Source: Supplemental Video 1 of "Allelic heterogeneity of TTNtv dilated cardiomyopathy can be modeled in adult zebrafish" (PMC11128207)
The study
The authors compare zebrafish lines with truncating mutations in exons encoding the Z-disc (Z) or A-band (A) region of titin, and null lines with the full titin-encoding sequences removed. Zebrafish have two titin genes in tandem: ttna (a), expressed predominantly in the heart, and ttnb (b); d means both are mutated.

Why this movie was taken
It is part of the basic description of heart contraction in homozygous mutants. Twelve labelled panels show live fish in what looks like transmitted light, head to the right, with no fluorescent marker. Top row, 2 days post-fertilization (dpf): WT, dZ/dZ, dA/dA, d-null/d-null. Middle row, 2 dpf: aZ/aZ class I, aZ/aZ class II, aA/aA, a-null/a-null (the available text does not define the classes). Bottom row, 9 dpf: WT, bZ/bZ, bA/bA, b-null/b-null. No clock or scale bar is printed; frame interval and playback speed are not given, and many frames are repeats.

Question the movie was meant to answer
Does heart contraction differ among these genotypes, and if so, how and in which chambers?

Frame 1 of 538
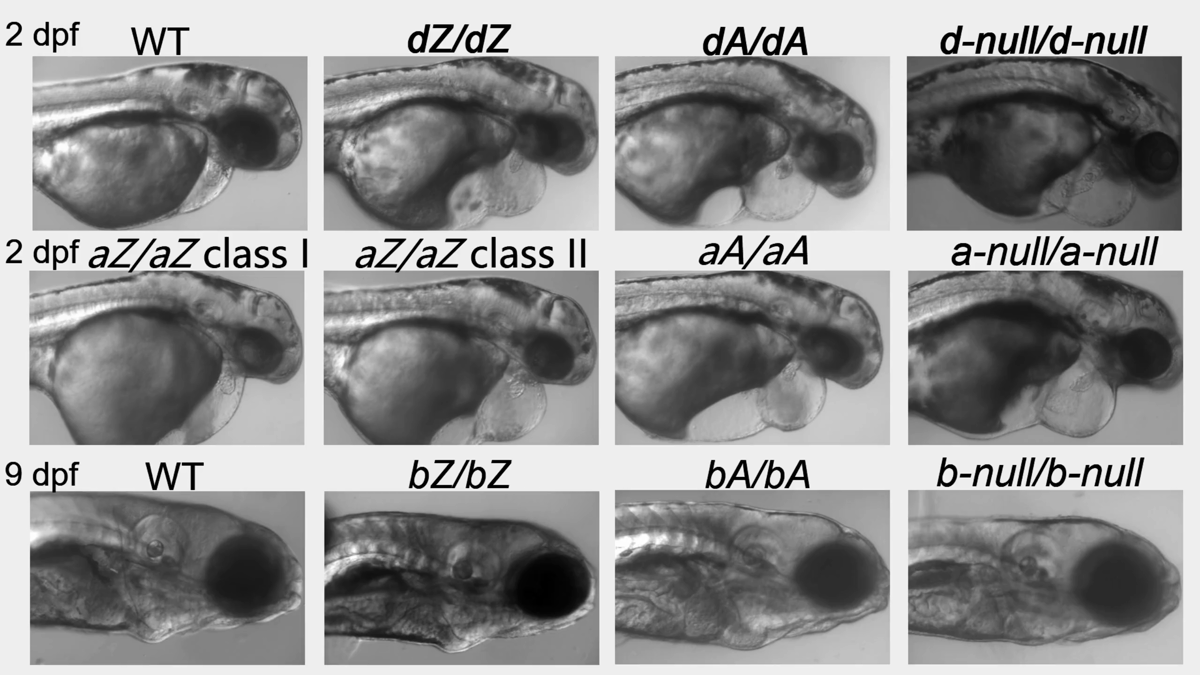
The embryonic zebrafish heart is a two-chambered muscular tube in the pericardial cavity, between yolk and head: the atrium takes in venous blood and the ventricle ejects it. Each beat depends on cardiomyocyte sarcomeres, where titin is known to run from Z-disc to M-band as assembly scaffold and elastic spring. The mutants test whether contraction depends on where titin is truncated, on losing it completely, and on which gene is hit, with ttna the predominantly cardiac copy. Because 2 dpf embryos get enough oxygen by diffusion, they can survive with a failing heart.

Fluid balance already differs between genotypes. The 2 dpf WT pericardium fits closely, whereas both-gene mutants and aZ class II, aA and a-null embryos have ballooned pericardial sacs, several with fluid also beside the yolk; in a-null the heart looks thin within its sac. Class I aZ embryos seem less swollen. Such edema usually follows poor pumping, so the hearts have probably been weak for hours, though edema can have other causes. At 9 dpf, b mutants show no obvious ballooning and resemble their WT, consistent with ttnb being less needed in the heart. One still cannot show beating or which chamber fails.

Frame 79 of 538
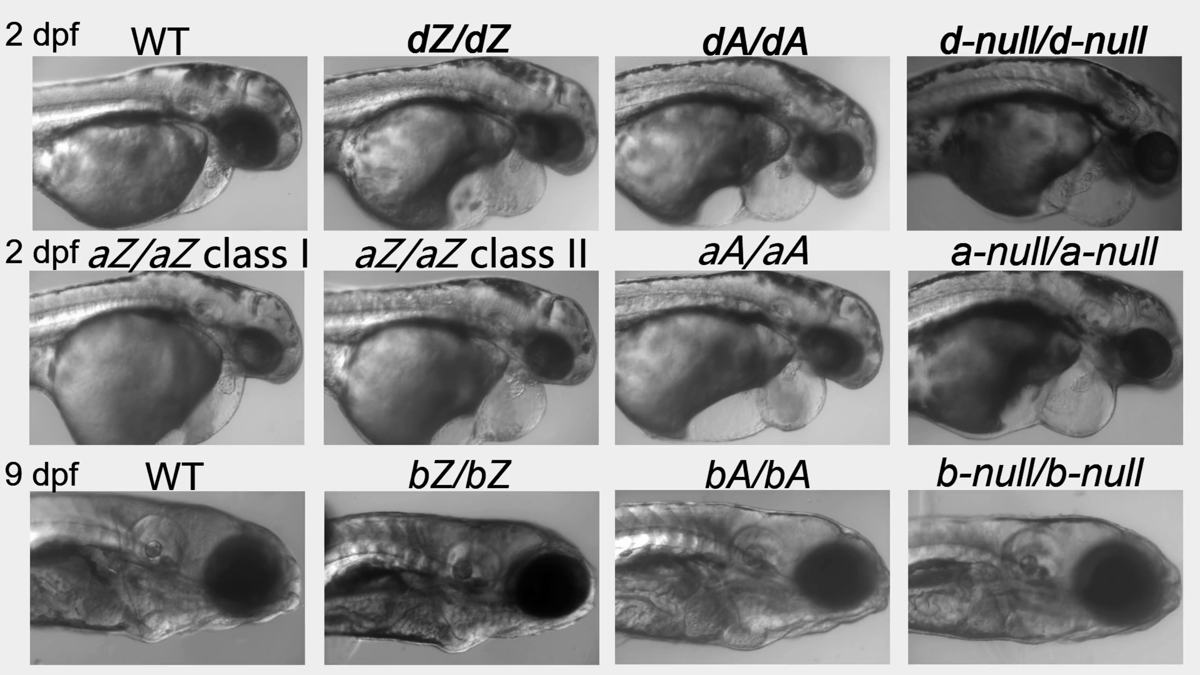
Hearts of several genotypes beat over this interval while the edema stays fixed, because sarcomere shortening reshapes a chamber within one beat whereas pericardial fluid builds up over hours. In 2 dpf WT the textured chamber between yolk and throat shrinks toward the head, swells and shrinks again. Granular texture also keeps changing in the vessels below its notochord, most simply blood cells being driven along; the mutant embryos show no such movement there.

Class I aZ beats too, but weakly: the edge of its compact, rounded chamber draws in and out. That chamber lies at the head end of the heart, so it is probably the ventricle.

The a-null heart is not arrested. Its folded compact chamber keeps its outline and only rocks, while the paler, thin-walled chamber toward the yolk, probably the atrium, pulses slightly. In dA the compact chamber is likewise tugged rather than squeezed. At 9 dpf the WT, bZ and bA hearts beat strongly beneath the throat.

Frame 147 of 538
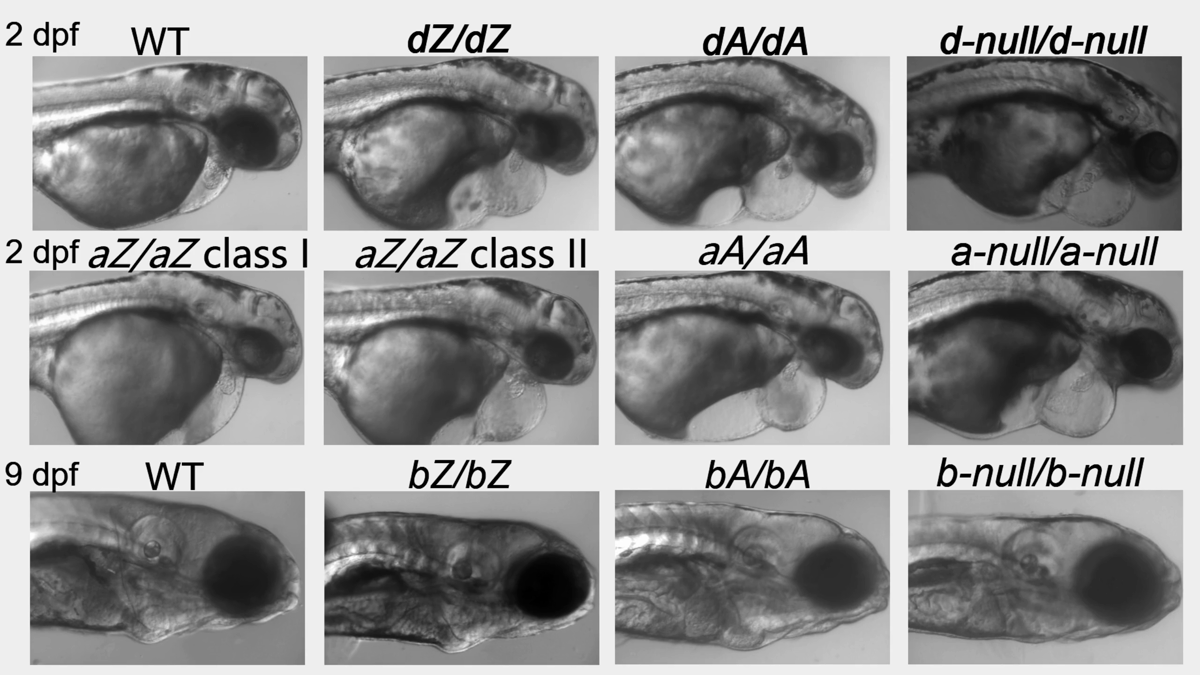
The 2 dpf WT heart completes another beat here: its chamber shortens toward the throat and refills, so that it is enlarging again at the end. Class I aZ also goes through one weak contraction, and its compact ventricle then relaxes. Clear fluid separates this ventricle from the pericardial wall, so contraction is present but evidently not strong enough for normal fluid balance.

In aA and aZ class II the compact chamber hardly shortens. Faint rhythmic movement remains around it, showing that excitation still reaches some contractile muscle. In a-null the paler chamber on the yolk side pulses again while the folded chamber is mostly carried along. This fits a ventricle that can be activated but cannot develop useful shortening. Other zebrafish titin (pickwick) mutants also have weakly contracting hearts with pericardial edema (PMC4073266).

The bA ventricle, a granular curved chamber beneath the throat, keeps shortening and lengthening. That supports the earlier reading that ttnb truncation leaves the heart contractile.

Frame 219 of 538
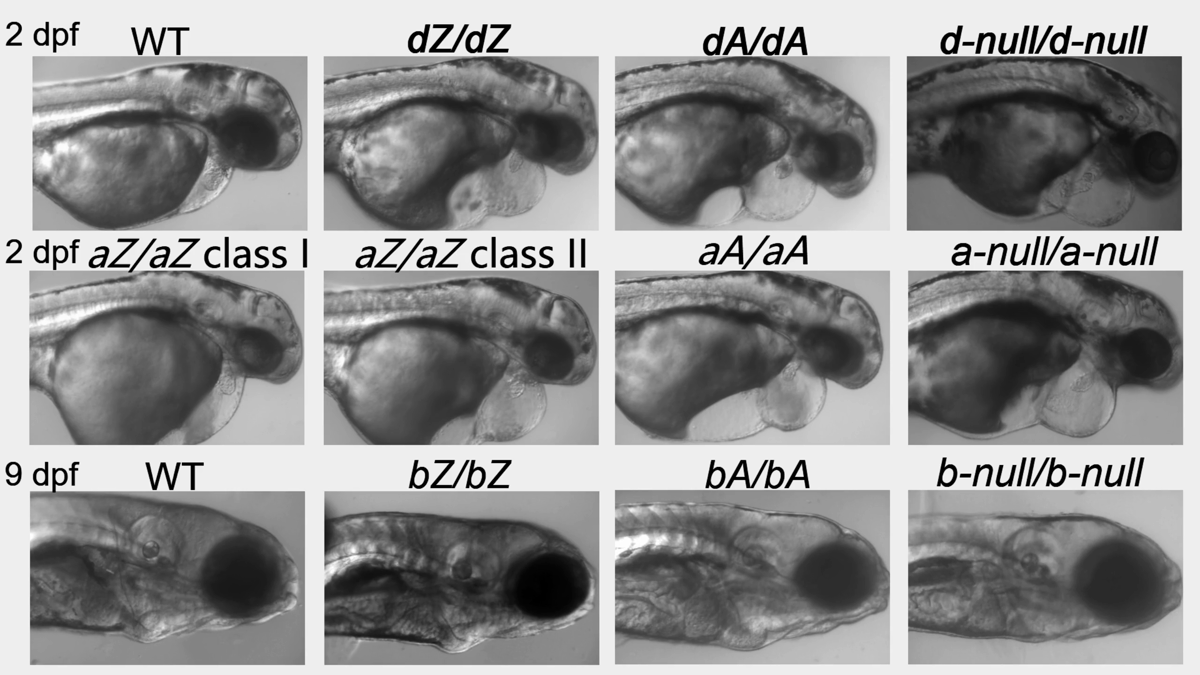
Beating continues at the same graded strengths, with no new behaviour. Class I aZ contracts once more, and the order of its chambers can now be followed: the compact ventricle shortens first in this cycle, and the tapering chamber along the yolk changes shape out of phase with it. Such alternation is what a two-chambered pump should show, so conduction between its chambers probably still works.

In a-null the paler yolk-side chamber pulses while the folded ventricle keeps its shape and shifts as a unit. The most affected chamber in this embryo is therefore probably the ventricle. The zebrafish atrium and ventricle use different myosins and meet different loads, which could explain why losing titin does not silence both equally, though this movie cannot test that.

The b-null heart also moves beneath the throat, with its pale wall changing shape from image to image, although drift of the whole larva makes its rhythm harder to follow.

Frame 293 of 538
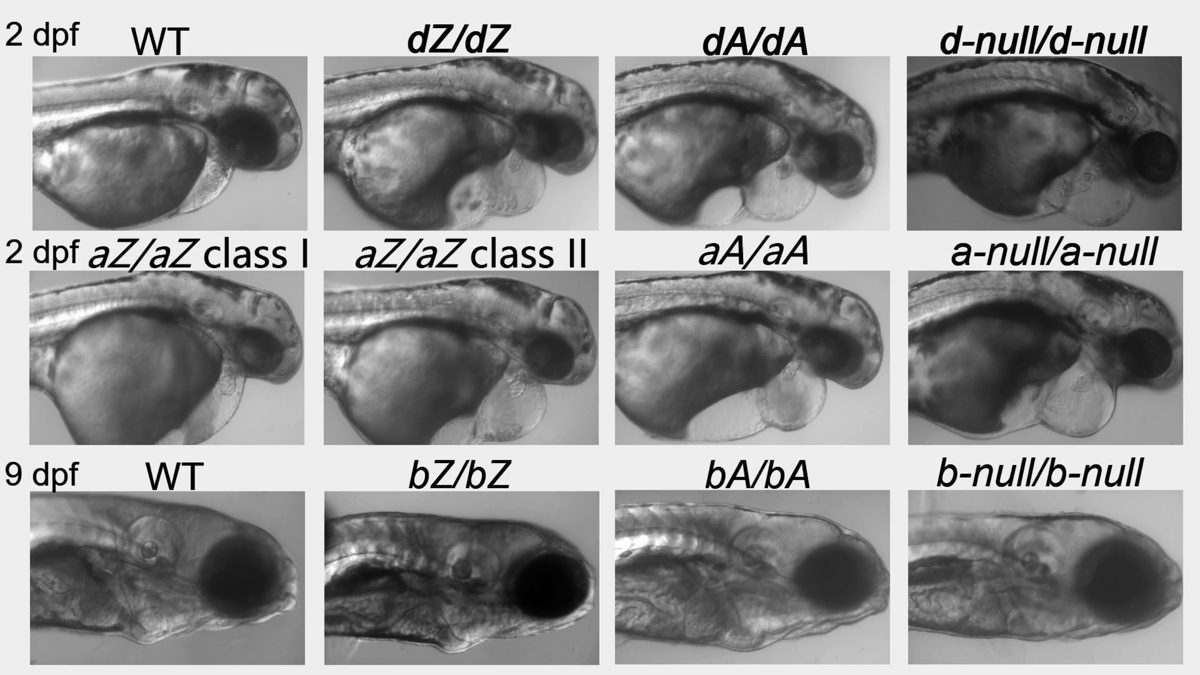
The hearts keep beating through another cycle, and titin damage shows a graded effect on ventricular shortening. The 2 dpf WT ventricle contracts and refills fully. The class I ventricle contracts once, weakly but clearly. The compact ventricles of aZ class II, aA, a-null and dZ scarcely change area, and the a-null yolk-side chamber gives another small pulse.

An internal titin promoter makes a shorter product (Cronos) that escapes Z-disc truncations but not A-band ones. It could help class I, but there are reasons for doubt. Zebrafish ttna truncations on either side of this promoter severely weaken the heart, with the clearer rescue in skeletal muscle (PMC4720518), and Cronos transcripts are low in developing hearts (PMC12854356). Class II and dZ are also clearly swollen and nearly still, so Cronos can at most be part of the explanation.

The unswollen b-null larva and its moving heart fit ttnb being dispensable for pumping.

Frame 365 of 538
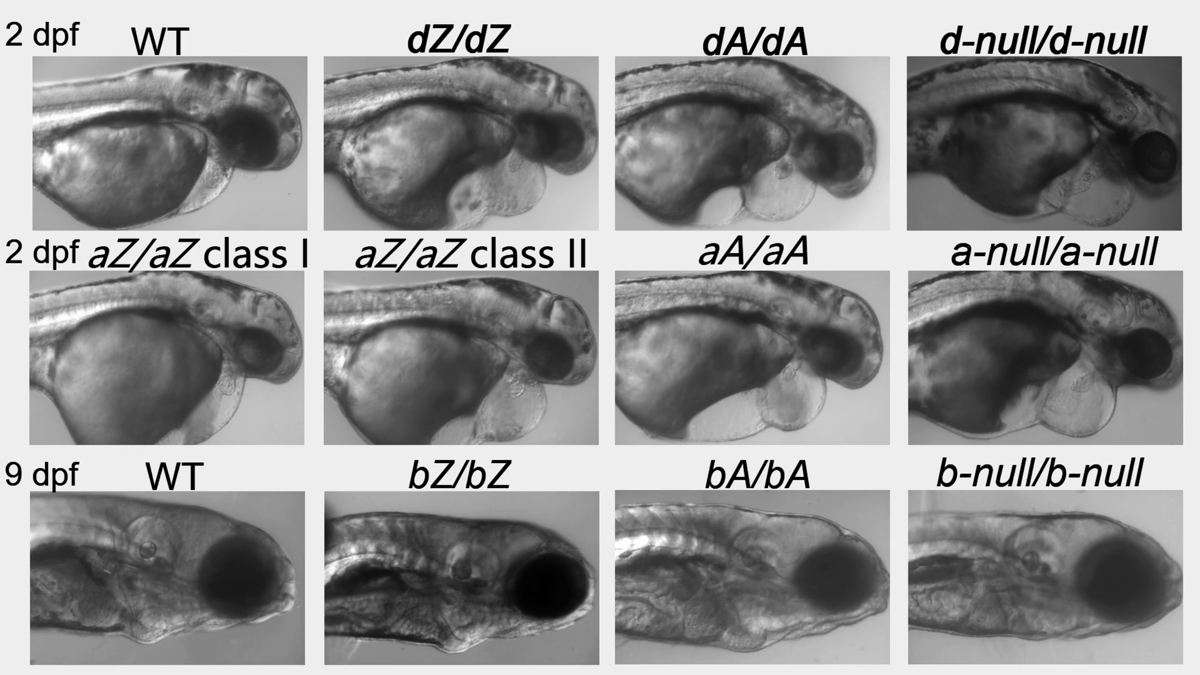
The 9 dpf hearts beat vigorously in WT, bZ and bA, with chamber walls beneath the throat moving far more than neighbouring tissue. Truncating ttnb thus probably leaves enough intact titin, made from ttna, for working sarcomeres. In bA the granular ventricle shortens from its rear end toward the outflow and then lengthens again, as in an effective ejection and filling. The 9 dpf WT larva also drifts slowly as a whole, but its heart motion stands out against that.

Class I aZ contracts once more and refills, so its rhythm is regular rather than an occasional twitch. Its ventricle still moves less than the 2 dpf WT ventricle, consistent with its intermediate swelling.

The dA heart is jerked at intervals, and the yolk edge beside it moves too, yet the compact chamber barely changes area. Something upstream is probably pulling it, most likely the atrium. The sacs neither grow nor drain, so pumping failure looks established.

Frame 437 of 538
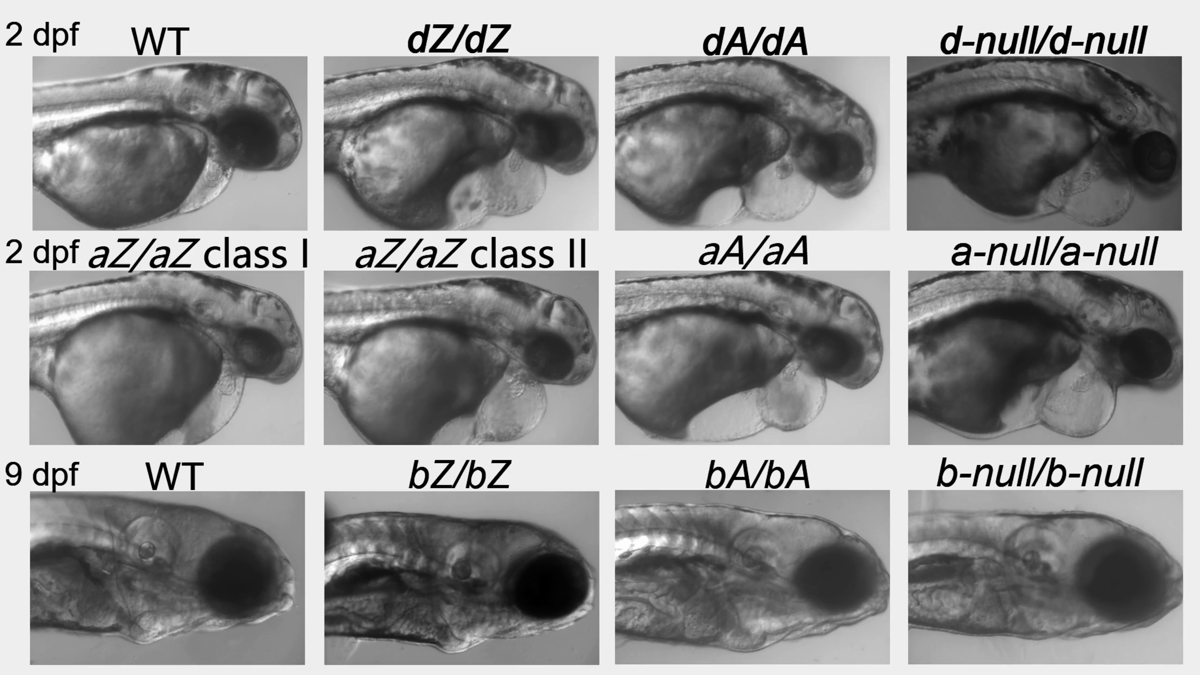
The system repeats its beats at unchanged strength. Class I aZ shows another full contraction and is relaxed again at the end, with the tapering chamber on the yolk side contracting after the ventricle in this sequence. In a-null the yolk-side chamber pulses and the folded ventricle mainly rocks.

Class I and class II carry the same aZ/aZ label, yet one ventricle shortens clearly and the other hardly moves. The position of the truncation alone therefore cannot explain their severity. The earlier Cronos idea would need something that varies between embryos, such as the amount of short titin, exon skipping, genetic background or compensation by ttnb. The dZ ventricle moves least of the Z-disc group, which would fit some buffering by ttnb when only ttna is truncated. Class II is nearly as still, so this remains a guess.

The 9 dpf WT, bZ and bA hearts keep beating; the bA ventricle is shortened at the end of this interval.

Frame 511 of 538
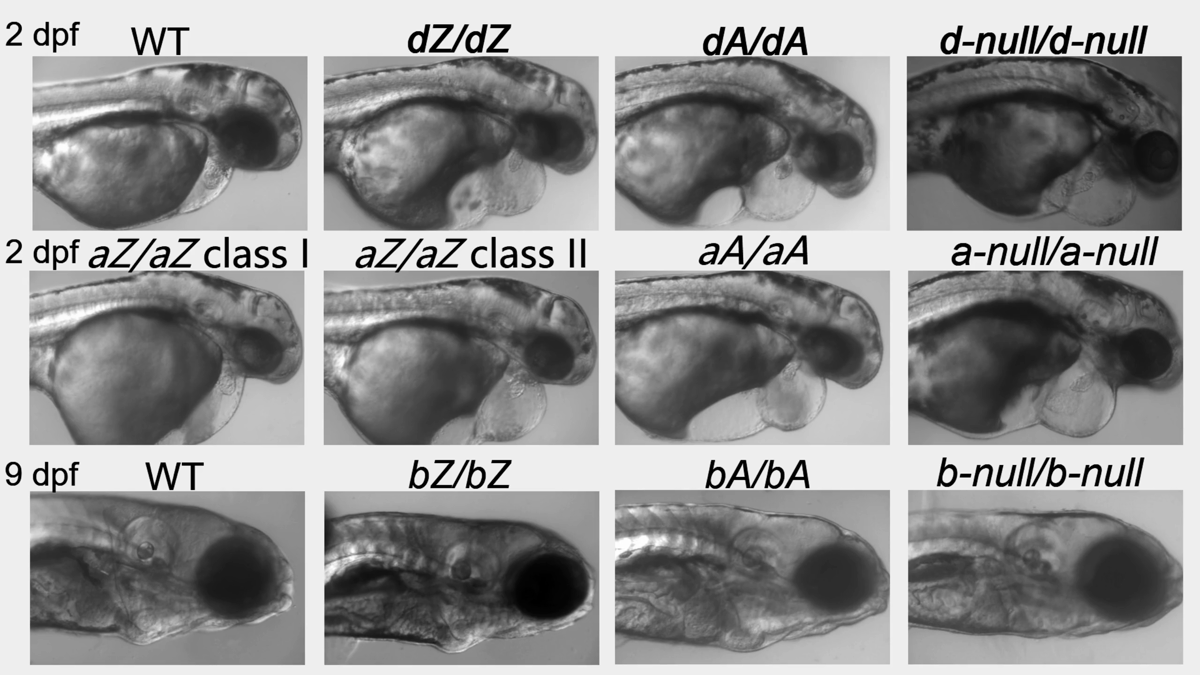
The beat pattern holds through another cycle while the pericardial sacs neither fill nor drain. The class I ventricle goes from relaxed to shortened and back, so its pump is weak but rhythmic. In a-null the yolk-side chamber pulses while the folded ventricle keeps its shape, so this heart is still driven but ejects little. The d-null embryo shifts bodily within its sac and trunk together late in the interval. That is not heartbeat, though its folded heart does show a separate, slow rhythmic movement of its own.

The age of the b larvae strengthens the contrast between the genes. By 9 dpf a heart that failed early would normally have produced obvious edema, yet bZ, bA and b-null remain unswollen and their hearts move. Intact ttna therefore probably supplies enough titin for adequate cardiac sarcomeres, while ttnb cannot replace it in the a mutants at 2 dpf. The failure seems deepest in the ventricle, with some movement kept on the atrial side.

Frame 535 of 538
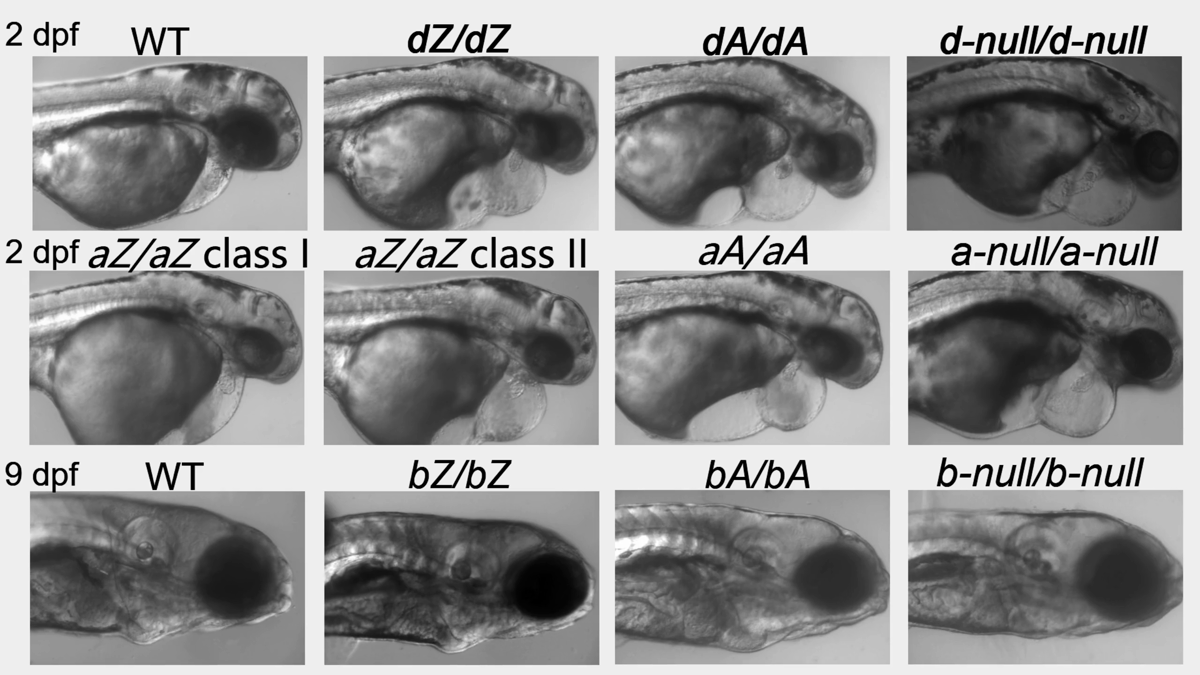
The bA ventricle refills: its rear end moves back and the granular chamber lengthens, having been shortened at the start. In class I aZ the ventricle does the opposite, passing from relaxed to shortened, while the fluid around it stays the same. The 2 dpf WT chamber is full again. This interval is too short to show a whole beat in the severely affected hearts, whose sacs are unchanged.

Losing ttnb as well as ttna does not make the edema obviously worse, since the both-gene embryos are swollen much like aA and a-null. Ttnb probably adds little to pumping at 2 dpf. In other work its transcripts are in the heart at 1 dpf but undetectable by 3 dpf (PMC12854356).

Overall, the movie shows a ttna-dependent failure of ventricular shortening that is partial in class I aZ. Rhythm survives in the swollen hearts, and in a-null the clearest remaining deformation lies in the probable atrium.

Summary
Each heartbeat requires cardiomyocyte sarcomeres, scaffolded and tensioned by titin, to shorten the chamber walls and push blood from atrium to ventricle. When pumping fails, fluid collects around the heart over hours, while 2 dpf embryos survive on diffused oxygen.

Edema is present from frame 1 and stays steady through frame 535; no real-time clock is given. The hearts, however, beat throughout. The 2 dpf WT heart contracts strongly about nine times, with texture moving in its trunk vessels as expected of flowing blood. Class I aZ contracts about seven times, weakly, its ventricular area changing by roughly 9%. In aZ class II, aA, a-null and both-gene embryos the compact ventricle changes area little (about 1-3%) and is partly carried along, but faint rhythmic movement persists. No trunk flow is visible in any 2 dpf mutant, including class I.

At 9 dpf the WT, bZ and bA hearts beat strongly, and the b-null heart also moves; none of these larvae is obviously swollen. Ttna therefore appears to be the copy pumping depends on.

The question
Yes, contraction differs among these genotypes. It is strong in 2 dpf WT, reduced in class I aZ, and severely reduced in aZ class II, aA, a-null and all both-gene embryos; ttnb loss spares the beat. The severe hearts are weak, not arrested.

The chamber question is answered in part. The ventricle, taken as the compact chamber at the head end, is clearly weakened. In class I it still contracts, and the yolk-side chamber, probably the atrium, alternates with it. In a-null the probable atrium pulses (area change about 4%) while the ventricle mostly rocks, and dA looks similar. In aA, aZ class II, dZ and d-null the movement is too small, or the chambers overlap too much, to compare them safely. Chambers are identified by position only, each genotype is one animal, and the areas come from a single view. Beat rates in real time, and comparisons of rate between panels, are not possible without the frame interval.

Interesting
1. Class I and class II aZ embryos share a genotype label, but one ventricle shortens clearly and the other hardly moves. Varying amounts of a short internal titin (Cronos), exon skipping or genetic background could explain this. I am confident of the difference in these two embryos, but not of its cause. Sort siblings by class, sequence their titin transcripts, measure Cronos protein, and delete its promoter in aZ fish.

2. Class I beats regularly yet shows no trunk blood flow like that in WT. Its stroke may be too small to eject, or valves may leak, or the vessels may simply be out of focus. My confidence is moderate. Image a gata1 red-cell reporter in the same embryos while measuring ventricular shortening.

3. In a-null, and probably dA, movement persists on the atrial side while the ventricle barely deforms. Atrial sarcomeres may need less titin, or may simply face less load. Elsewhere ttna mutants lose function in both chambers from 3 dpf (PMC12854356), so timing may matter. Follow both chambers with labelled myosins and sarcomeres from the first beat to 3 dpf.

